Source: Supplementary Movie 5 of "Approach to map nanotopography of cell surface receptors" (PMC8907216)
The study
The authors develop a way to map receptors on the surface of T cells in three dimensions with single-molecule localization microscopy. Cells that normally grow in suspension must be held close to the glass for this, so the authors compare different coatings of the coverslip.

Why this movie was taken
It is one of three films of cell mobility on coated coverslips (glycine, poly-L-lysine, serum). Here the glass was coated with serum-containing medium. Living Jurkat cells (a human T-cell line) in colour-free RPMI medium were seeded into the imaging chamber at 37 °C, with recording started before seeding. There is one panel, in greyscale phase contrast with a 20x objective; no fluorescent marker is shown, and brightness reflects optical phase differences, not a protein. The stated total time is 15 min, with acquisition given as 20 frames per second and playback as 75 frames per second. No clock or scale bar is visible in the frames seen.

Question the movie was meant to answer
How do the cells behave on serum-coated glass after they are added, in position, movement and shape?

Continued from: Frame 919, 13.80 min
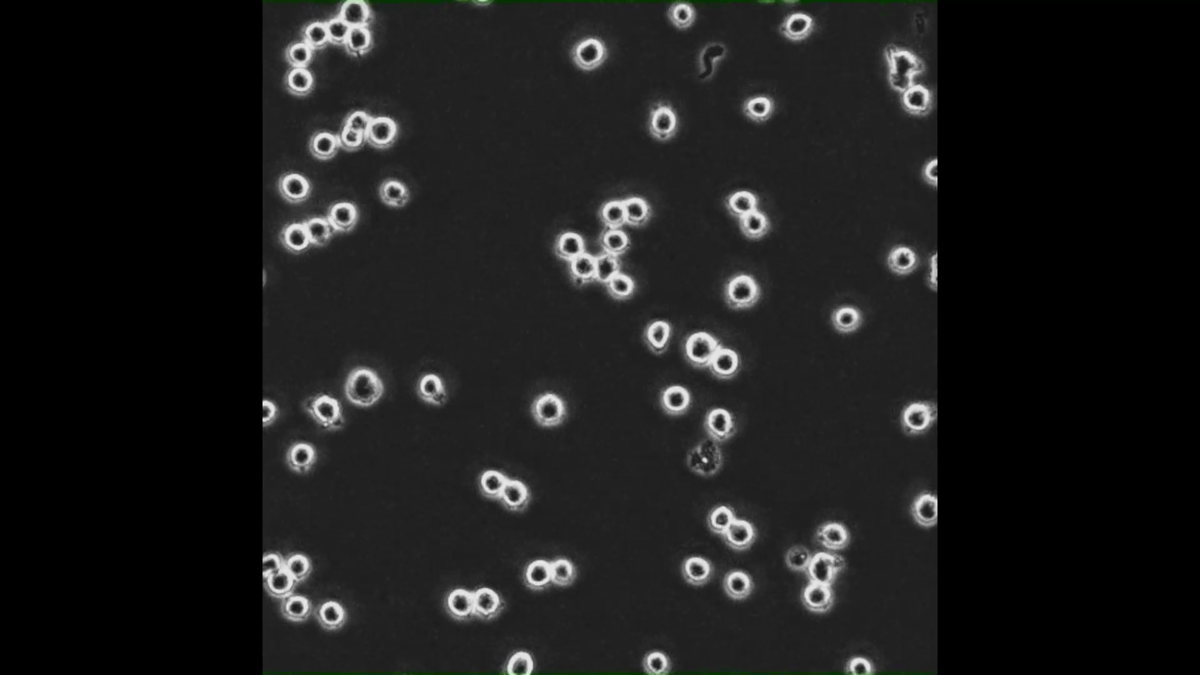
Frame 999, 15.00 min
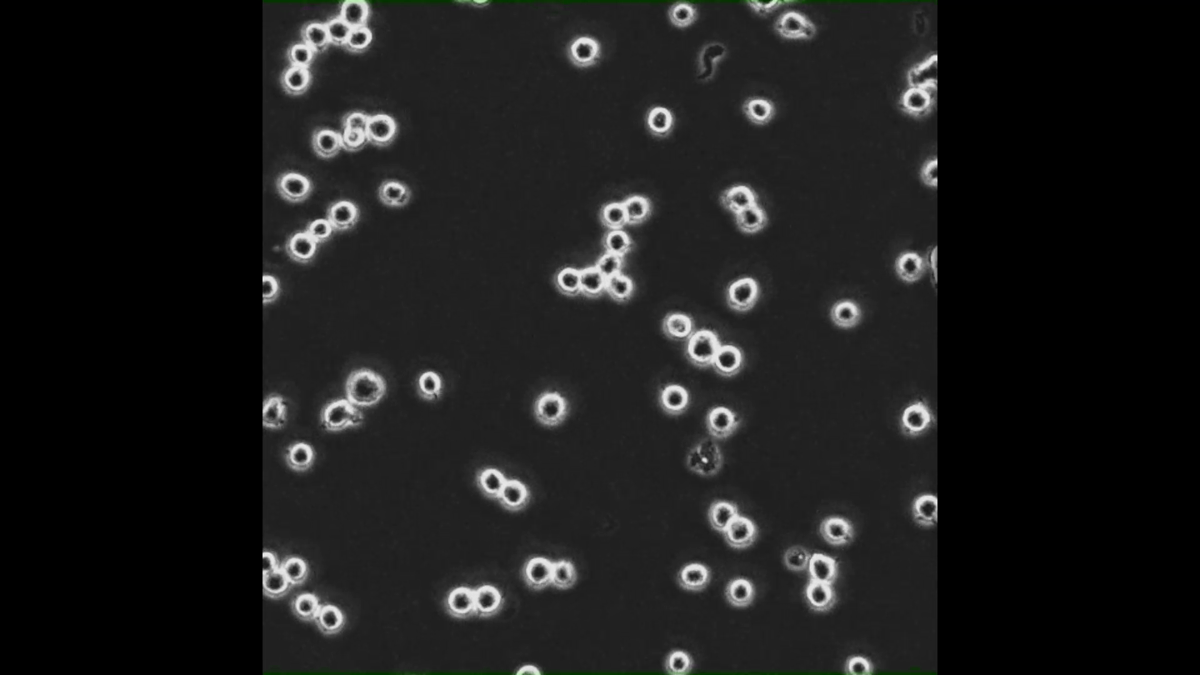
Common drift has almost stopped: most cells shift by less than a quarter diameter, and the few that travel go different ways. The cause stays open, because no fast particle reports whether the medium above still flows. Stillness could mean fading flow or contacts that have strengthened with time, so it cannot by itself be read as adhesion.

The remaining movement is individual. The outer arm of the central chain swings by about one cell diameter, faster after 14.4 min, while the cells beside it hardly move, so the contacts act like hinges. Nearby, a teardrop cell rounds up by 13.99 min and moves against a larger, nearly stationary cell; at left, a ragged cell does the same while elongating. Both could be weakly motile or rolling, but crawling is not shown.

Shape stays labile: a cell near the upper edge sharpens into a spindle from 14.8 min, while an angular cell at lower right becomes more compact. After 15 min no broad lamella has formed, so serum leaves these Jurkat cells mostly round, with variable and often weak anchorage.

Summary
Jurkat cells settle under gravity onto a serum-protein layer, where weak contacts, flow and cortical contraction decide their position and shape. At 0.00 min many cells are still out of focus above the glass; most have landed by 2.59 min. Loose cells then slide together past a fixed fragment, while unfocused objects travel much faster, consistent with flow that weakens near the surface. Other cells stop on landing or pivot on small contacts, and moving cells pile up against them. The median drift is about 0.6–0.9 cell diameter per minute until 8 min, then falls steadily to about 0.3 by 9.5 min and 0.1 by 14 min.

Many early cells are angular, knobbed or elongated (2.59 min), but most are round by 5–6 min. One cell forms a waist at about 2.4 min, loses it by 5.6 min, shortens its spiky end to a point by 7.3 min and is a sphere by about 7.7 min. Actomyosin contraction probably drives this rounding. New points, such as those at 11.4–12.2 min, soon retract. By 15.00 min individual cells still shift, and no broad lamella has formed.

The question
Serum leaves most cells compact and anchors them unevenly: compare 2.59, 5.59 and 9.05 min, when some bodies keep their places while others drift. It does not reliably immobilise this population during the first 9–10 min. The companion films support a coating effect: on glycine and poly-L-lysine, cells after 1.5 min move only about 0.1 diameter per minute or less, although unfocused objects keep streaming past. On glycine, many cells also flatten into larger discs with weak halos after about 9 min, a change absent on serum. Flow at the glass was not measured in any film, so the comparison is not at known shear.

Motility is less clear. Shared drift fits flow, and rare upstream or cross-flow shifts do not establish crawling. Free rolling does not fit every cell: one slides two diameters from 1.7 to 3.0 min with its knob upstream throughout. The late quiet does not prove adhesion, because basal contacts and late flow are not visible.

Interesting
1. Round cells differ in retention, and loose cells slow with time. One at upper left keeps its place from 2.59 to 15.00 min while equally round cells pass. Drift falls to about a third between 8 and 10.5 min, yet particles above the cells still cross as fast as at 2 min. Strengthening contacts, or weaker flow only near the glass, could explain this; fibronectin strengthens Jurkat adhesion to glass in force measurements (PMC4964354), but nonspecific sticking is possible. I am confident of the slowing, not its cause. Interference reflection microscopy, integrin blockade and controlled shear would test it.

2. Two necked cells shift most of their bulk into one lobe (5–8 min), and their remnants later disappear. Cortical contraction probably moves cytoplasm through the neck; cytokinesis is unlikely. Confidence is moderate, as a shed remnant is possible in the second cell. DNA, F-actin and myosin imaging with myosin II inhibition would test it.

3. The population becomes rounder before drift slows: clearly elongated bodies fall from about one in five at 1.4–2.2 min to one in ten by 5–6.5 min, whereas drift declines only after 8 min. This may reflect recovery from seeding stress or failure to stabilise protrusions on serum. The trend is clear, though cell turnover, touching cells and focus may contribute; the cause is a guess. Tracking cells after gentle or vigorous seeding, on serum with or without fibronectin, would separate these.

